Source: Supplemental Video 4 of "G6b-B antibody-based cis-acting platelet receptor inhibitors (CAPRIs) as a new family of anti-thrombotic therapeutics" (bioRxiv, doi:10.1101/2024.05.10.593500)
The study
The authors build bispecific single-chain antibody fragments, called CAPRIs, that link the platelet co-inhibitory receptor G6B to an activating receptor, either the collagen receptor GPVI or the Fc receptor CD32A. They test what these do to human platelets in suspension and under flow.

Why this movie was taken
It is one of eight movies of the same collagen flow assay, one untreated and seven with different antibody fragments. Here, hirudin-anticoagulated whole blood from a healthy donor was treated with 0.2 µM G6B-CD32A CAPRI for 15 min at 37°C, then perfused through a collagen-coated channel at 1,500 s-1 for 5 min at 37°C. Single panel, label-free differential interference contrast (DIC) microscopy; grey levels are optical contrast, not a fluorescent marker. The surface carries collagen fibrils. The printed clock runs from 00:00 to 05:00 (min:s), 31 frames, so about 10 s apart. No scale bar is visible in the frames supplied; 'videocandy.com' is a watermark.

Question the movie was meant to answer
How do platelets from blood treated with this molecule behave on collagen under arterial shear over 5 min?

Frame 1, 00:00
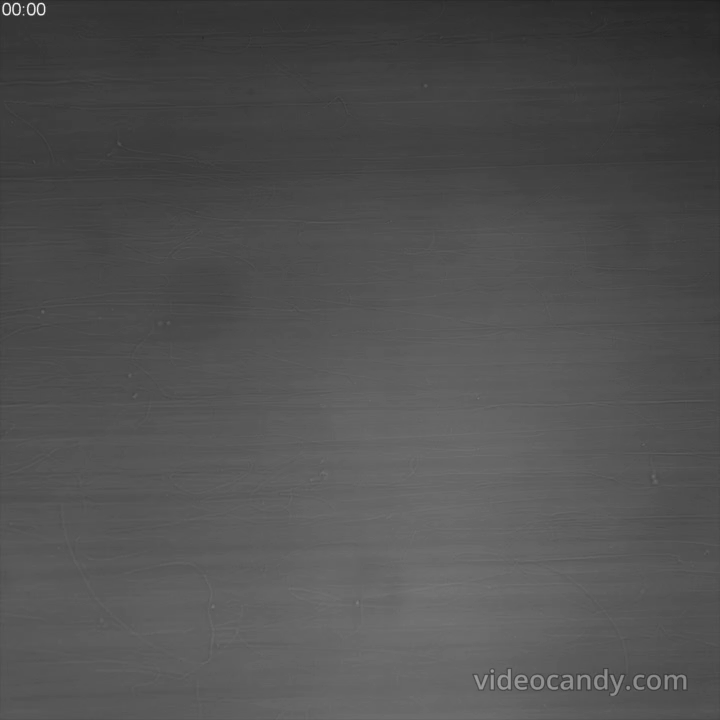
Platelets in this assay meet a bare collagen surface under arterial shear. In other work, plasma von Willebrand factor binds the collagen and catches platelets through GPIb. GPVI then senses the collagen and signals through ITAM motifs and Syk, while integrin α2β1 steadies adhesion. Activated αIIbβ3, with released ADP and thromboxane, recruits further platelets into aggregates. Hirudin blocks thrombin, so growth here should depend on platelet receptors rather than on fibrin.

G6B normally restrains ITAM signalling by recruiting the phosphatases Shp1 and Shp2 to its ITIM/ITSM motifs. The CAPRI is designed to hold G6B beside CD32A, which carries its own ITAM but is not the collagen receptor. The test is therefore whether this pairing dampens the collagen response, leaves GPVI largely free to drive it, or even activates platelets by clustering CD32A.

At the start, the collagen is almost unoccupied: thin, curved fibrils lie exposed, and no aggregates are visible. A few small refractile bodies sit on or near fibrils, probably the first single platelets to be captured, although DIC alone cannot identify them. The streaks along the channel are probably blood cells moving too fast to resolve, which suggests that perfusion is already under way.

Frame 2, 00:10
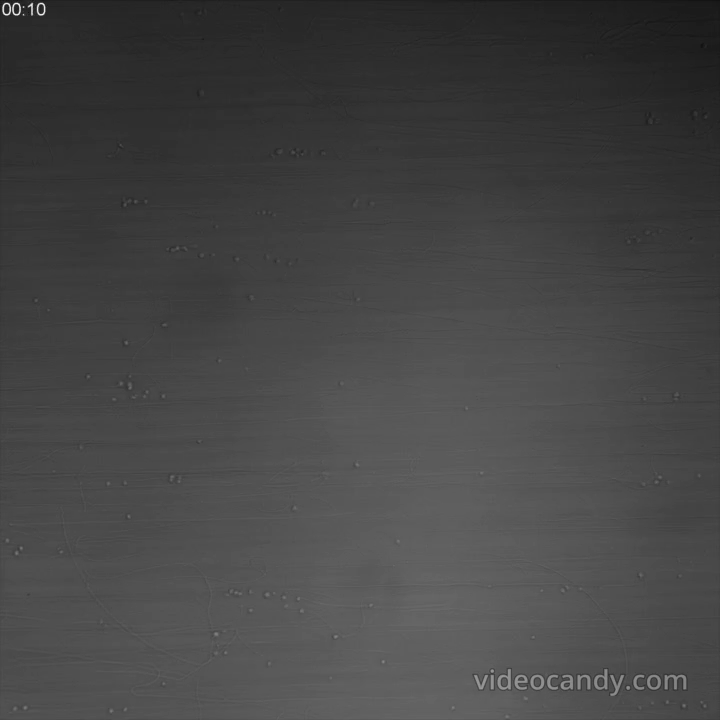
Platelets from the treated blood are now being captured across the collagen, so the G6B-CD32A CAPRI has not abolished first attachment. Within ten seconds the handful of small bodies has become more than a hundred, mostly singles and pairs, some sitting on visible fibrils and large stretches still empty. Such fast capture at this shear probably begins with GPIb gripping collagen-bound von Willebrand factor, a step that needs little ITAM signalling. GPVI may nevertheless help newcomers to stay: in the companion movie of blood treated with G6B-GPVI v2, only about a dozen platelets are held at the same clock time. The rapid capture here therefore hints that GPVI is available, although donors and blood arrival times may differ between movies.

Several platelets form short rows along the flow axis. They may be attached to fibrils laid in that direction, or platelets may be tethering just downstream of those already caught. Frames ten seconds apart cannot separate these, nor show whether individual platelets hold firm or roll and detach. A few tight groups exist, but no sizeable aggregate does. The informative test comes next: whether these platelets stay and recruit others through αIIbβ3 and released ADP and thromboxane.

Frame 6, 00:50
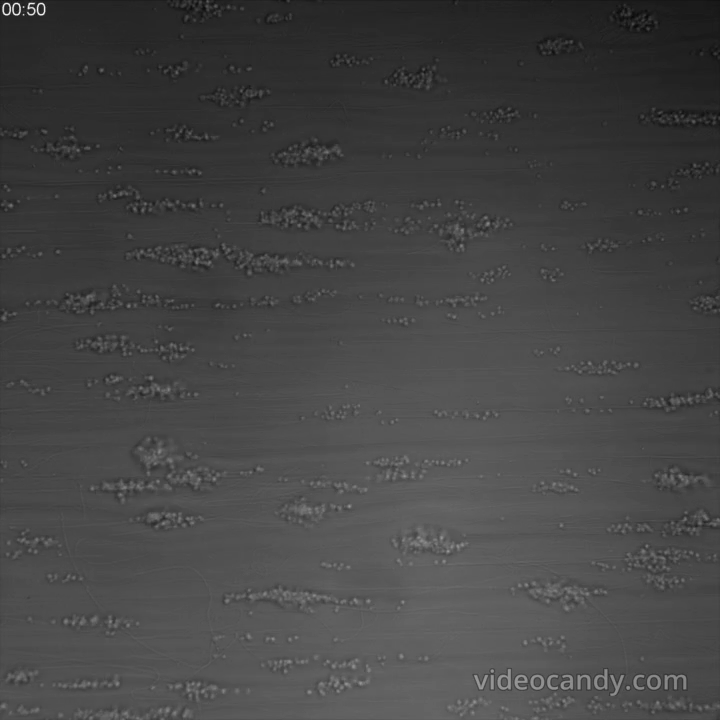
Platelets have moved from capture to aggregation, so the CAPRI-treated cells can still recruit one another. Several early rows stay put, fill in and then thicken across the flow, while other clusters arise where no platelet was held at 00:10. Small groups at 00:20 become dense, flow-aligned aggregates of dozens of platelets by 00:40. By 00:50 the tops of the largest blur, probably because platelets are stacking above the focal plane.

Stacked platelets cannot all be touching collagen. This growth therefore probably relies on αIIbβ3 bridged by fibrinogen and von Willebrand factor, with ADP and thromboxane activating newcomers. That suggests enough GPVI signalling survives to start the process, although CD32A clustering could contribute. Any partial inhibition can be judged only against untreated blood.

Growth is concentrated at these sites, with much collagen still open between them, as expected if local mediators and bound platelets favour further recruitment. Individual platelets remain distinguishable, so packing is still fairly loose.

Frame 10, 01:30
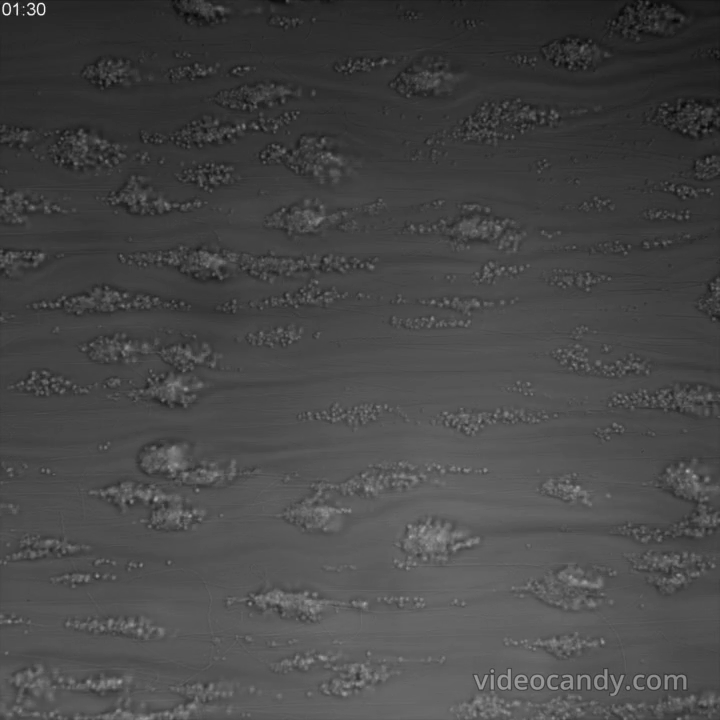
Platelet aggregation is now mainly upward and outward growth of established thrombi. Many rows have thickened into broad mounds, and by 01:10 more of their crowns lie above the focal plane. Neighbouring groups also join, and a few sparse groups fill in later, yet wide stretches of collagen remain almost empty. Platelets therefore still seem to be captured mostly beside or on those already bound, probably through αIIbβ3 and von Willebrand factor, with ADP and thromboxane activating newcomers.

The streaks of passing blood now curve around the larger mounds, so the thrombi are tall enough to divert flow. In other work, higher shear over a thrombus surface favours von Willebrand factor-GPIb capture, which could help sustain this growth.

A few small groups thin out beside growing mounds, through detachment or absorption, but no large thrombus is lost. The CAPRI thus has not blocked stable build-up so far; a slower rate remains possible.

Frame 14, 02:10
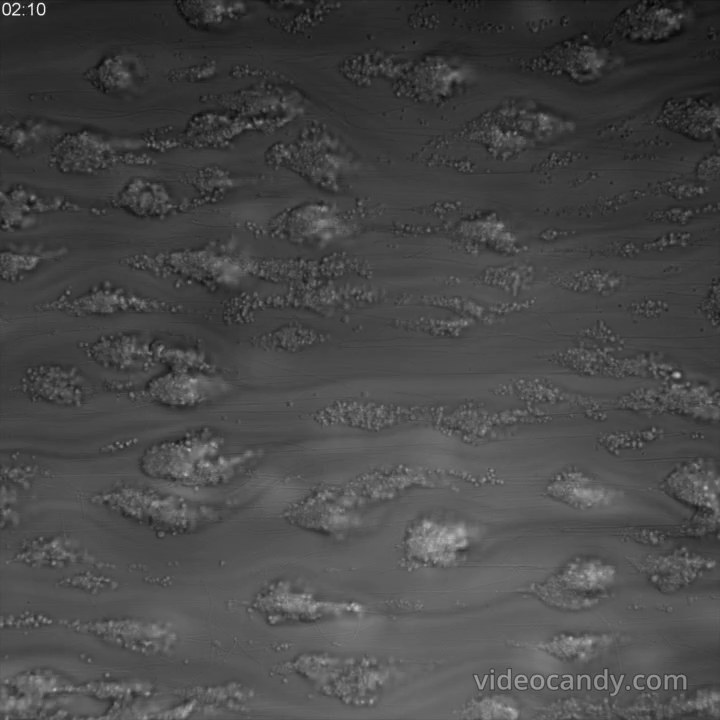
Platelet thrombi are now consolidating as well as growing. Neighbouring aggregates fuse into shared mounds, and two rows lying in line along the flow become nearly continuous as platelets fill the gap. New platelets also collect quickly at the upstream end of one row, forming a dense cluster within about 20 s, so recruitment remains active. A few fresh singles settle on sparsely covered collagen, but open stretches persist.

Several thrombi become rounder and more compact, losing trailing platelets or thin tails while their cores stay in place. Their platelets are harder to tell apart, partly because the crowns rise out of focus. Shear may be stripping weakly held cells, while actomyosin pulling through αIIbβ3 may draw the core together; in other work, such contraction does not require fibrin.

Firm cores that resist this shear suggest that αIIbβ3 activation is sustained despite the CAPRI. Whether GPVI alone or also clustered CD32A drives it remains unresolved.

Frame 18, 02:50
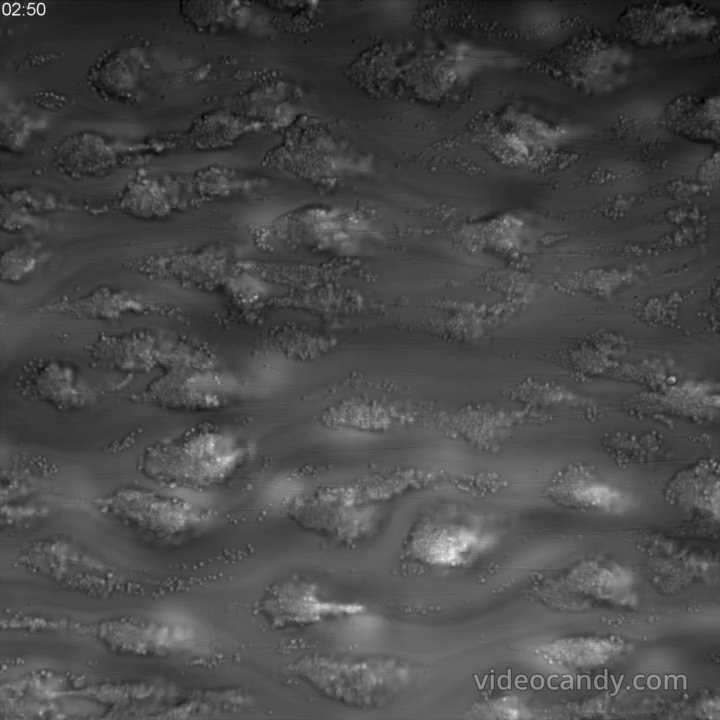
Platelet capture continues on collagen between the thrombi while the established mounds keep growing. More singles and short strings appear by 02:30 on sparsely covered surface, and by 02:50 one forms a long curved line downstream of a sparse aggregate. Several strings bend with the diverted blood streaks, so the thrombi are probably redirecting platelets, and perhaps ADP and thromboxane, onto new collagen. Alignment to hidden fibrils is an alternative. The treated blood therefore still supplies platelets able to adhere.

Neighbouring mounds fuse further, and platelets fill the cleft between two of them. One large thrombus keeps its tail until 02:40, then largely loses it as its downstream notch fills; shear may have torn the tail off, or contraction may have drawn it in. Steady hazy patches strengthen just downstream of several mounds, probably tall or trailing platelet masses above the focal plane. Most cores hold, so αIIbβ3 bonds still withstand this flow, with no sign that the CAPRI makes thrombi collapse.

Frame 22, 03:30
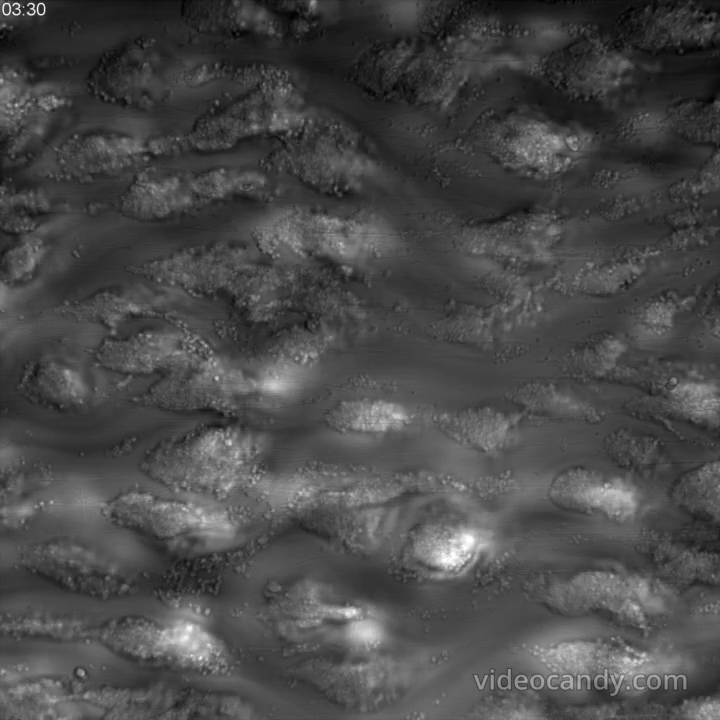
Platelet accumulation is still progressing, and the thrombi are increasingly reshaping the flow that feeds them. The curved string noted at 02:50 widens, then by 03:20–03:30 fills into a patch of dozens of platelets. Its first cells thus probably served as a new recruiting site, through αIIbβ3 and released ADP and thromboxane. Upstream, neighbouring rows broaden into nearly continuous masses, while blood streaks bend through the narrowing lanes between mounds. Hazy patches strengthen beside or downstream of several thrombi, and banded haze spans the gap between two of them by 03:20, probably overhanging platelets or deflected blood above the focal plane.

A few rounded bodies larger than platelets now sit on or beside thrombi. One has stayed at the edge of its aggregate since 02:00, first as a bright round spot and by 03:10 with a clearer outline; another lodges at a mound's downstream shoulder at 03:10. They are probably trapped red cells or leukocytes; activated platelets can hold leukocytes through P-selectin, but DIC cannot show this. The main masses persist without a visible plateau, so the CAPRI still permits sustained aggregation.

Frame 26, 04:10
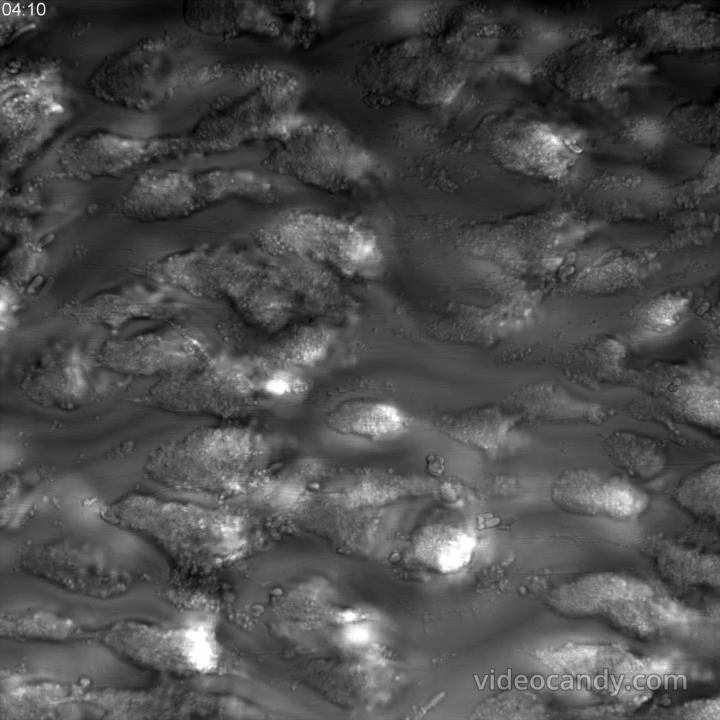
Established platelet thrombi are now consolidating more than spreading, while larger blood cells lodge among them in growing numbers. Most mounds keep their footprint but gain smoother, tighter outlines, and one draws in its ragged downstream end as that end becomes dense. This fits continued actomyosin pulling through αIIbβ3, although shear trimming would look similar. Strengthening hazy crowns suggest some growth continues upward, and one mound broadens to meet the platelet patch beside it.

A single round cell arrives beside a thrombus at 03:40, is part of a small group by 03:50 and remains there at 04:10. Similar cells, some tilted or paired, collect at other thrombus edges and clefts. Their size and outlines suggest mostly red cells, with leukocytes not excluded. They are probably retained where thrombi shelter them from fast flow, or by weak contacts with platelets; a general drop in flow is also possible. Large thrombi still hold, so the CAPRI does not prevent stable aggregation.

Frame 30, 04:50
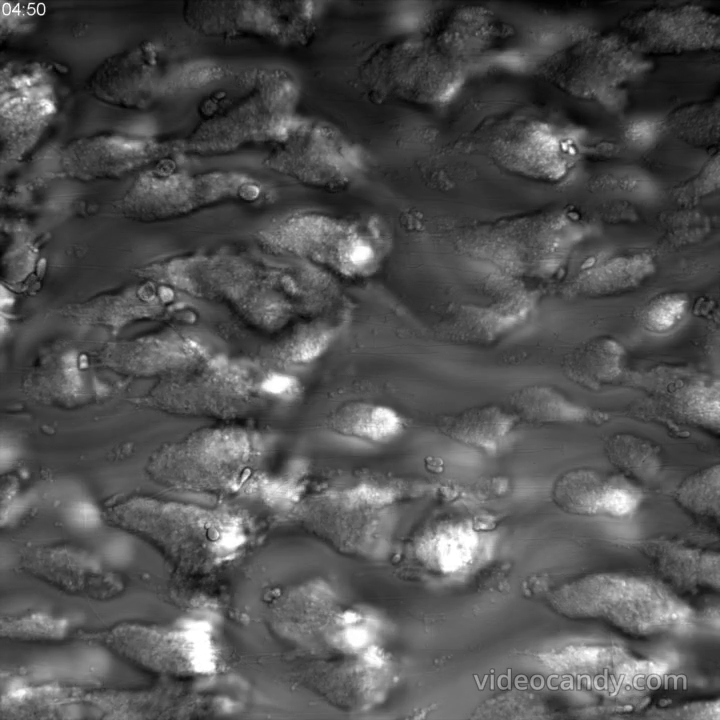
The platelet thrombi are tightening into smooth, dense masses while larger blood cells, mostly red cells by their outlines, settle onto them more often. Several mounds lose ragged edges and shorten their downstream ends without shifting their bases, consistent with continued contraction through αIIbβ3. Few new platelet groups form on the remaining collagen, so visible spread has slowed, though growth above the focal plane cannot be judged.

Some captures are stable: a cell on one thrombus stays from 04:20 to 04:50, and a lone cell on another is joined by two more by 04:40. A stretched, teardrop-shaped cell at 04:50 suggests tethering against flow. Many of these cells sit over the mounds rather than in their lee, so direct adhesion probably contributes alongside shelter. In other work, red cells interact with platelets through ICAM-4 and αIIbβ3 (PMC8047051), and hirudin makes fibrin trapping unlikely. Slower local flow could also help. Untreated blood in the companion movie also holds such cells, including a teardrop, so their retention need not reflect the CAPRI. The CAPRI-treated platelets thus still sustain firm thrombi near five minutes.

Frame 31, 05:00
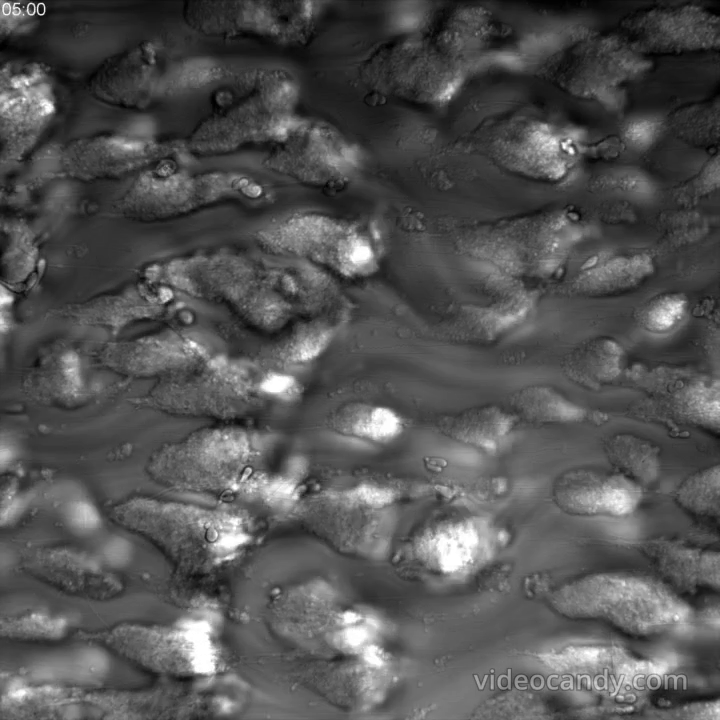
The platelet thrombi hold firm to the end of the run, while the larger cells, mostly red cells by shape, come and go on their surfaces. Over these ten seconds the mounds keep their outlines and bases, and little new collagen is covered. Meanwhile, a closely joined pair disappears from a thrombus crown, another cell leaves or shifts from a mound's downstream shoulder, and the lone cell on a narrow thrombus gains a neighbour. Some red-cell attachments are therefore brief, whereas platelet-platelet bonds, probably αIIbβ3-based, last.

The teardrop cell stays, as if held at one point while flow pulls the rest, and another cell lodges beside it. The cell held on the neighbouring mound also stays, with a slightly tapered outline. Blood streaks still bend around the mounds, arguing against stopped flow, though slower flow is possible.

Overall, blood treated with G6B-CD32A CAPRI captured platelets, built large thrombi and kept them for five minutes. Untreated blood and blood given the CD32A fragment alone also end in tall, fused thrombi, whereas G6B-GPVI v2 leaves flat rows of mostly separate platelets. The CAPRI therefore probably left GPVI signalling largely free. Platelets spread more slowly here than in the untreated movie, but at much the same pace as with the CD32A fragment, so donor differences or a modest effect remain possible.

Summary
Platelets in flowing blood bind collagen, become activated and recruit more platelets. In other work, von Willebrand factor and GPIb start capture, GPVI signals through its ITAM pathway, and αIIbβ3, ADP and thromboxane build the aggregate. With thrombin blocked by hirudin, fibrin should contribute little.

At 00:00 the collagen fibrils were almost bare. By 00:10 the CAPRI-treated blood had deposited more than a hundred platelets, mostly single or paired, and by 00:50 these had become flow-aligned aggregates, some stacking above the focal plane. From about 01:10 the largest thrombi were tall enough to bend the passing blood. From 02:10 to 03:30 neighbouring mounds fused, while new strings of platelets settled between them and one filled into a patch.

After about 03:40 spread over collagen levelled off. The mounds became smoother and denser, probably through αIIbβ3-linked contraction, with shear trimming as an alternative. Larger cells, mostly red cells by shape, lodged singly from 02:00 and in numbers after 03:40, some only briefly. The main thrombi still held at 05:00.

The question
Platelets from blood treated with G6B-CD32A CAPRI adhered quickly, aggregated and formed large, stable thrombi at this shear. The movie answers clearly how they behaved: 00:10 shows capture, 00:50 aggregation, 01:10 onward tall thrombi diverting flow, and 04:10 to 05:00 compact masses that persist.

What the molecule did needs the companion movies. Untreated blood, blood given the CD32A fragment alone and blood given the G6B fragment alone all build tall thrombi that fuse, whereas G6B-GPVI v2 leaves flat rows of mostly separate platelets and glenzocimab delays and reduces large thrombi. The G6B-CD32A movie clearly belongs with the first group, so the pairing probably left GPVI largely free to drive the collagen response. Its spread was slower than in untreated blood (platelet-textured area roughly 45% against 70% of the field at 01:30, 80% against 90% at the end) but close to that with the CD32A fragment alone, and nothing suggests extra activation through CD32A. Each condition is represented here by one movie, blood arrival times may differ, receptor binding is not shown, and DIC gives no thrombus volume, so a modest effect remains possible.

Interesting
1. Red-cell-like cells accumulate on thrombi, mainly after 03:40, and one is drawn into a teardrop at 04:50. This could mean point adhesion, perhaps ICAM-4 to αIIbβ3, or retention in slowed flow. The untreated movie shows similar cells and a teardrop, so the CAPRI is not needed. I am fairly confident of their arrival, but unsure of their identity and bonds. Label red cells and leukocytes, block ICAM-4, and measure local velocity.

2. Thrombi compact and lose ragged tails from 02:10 onward although thrombin is blocked. Platelets may contract without fibrin: in other work, thrombi formed on collagen with thrombin inhibited are tightly contracted and loosen when Syk is blocked (PMC8745592). Shear stripping could look similar. I am moderately sure of compaction and unsure of cause. Add blebbistatin after thrombi have formed, because myosin inhibition also weakens GPVI responses (PMC10877441), and track labelled platelets in three dimensions, which also removes focus as a confounder.

3. New platelet strings at 02:30–02:50 follow the diverted blood streaks, and one seeds a patch by 03:30. Existing thrombi may steer platelets, ADP and thromboxane onto new collagen, or the strings may follow hidden fibrils. Confidence is low to moderate. Image collagen alongside flow tracers, place artificial obstacles, and block P2Y12 and thromboxane synthesis.

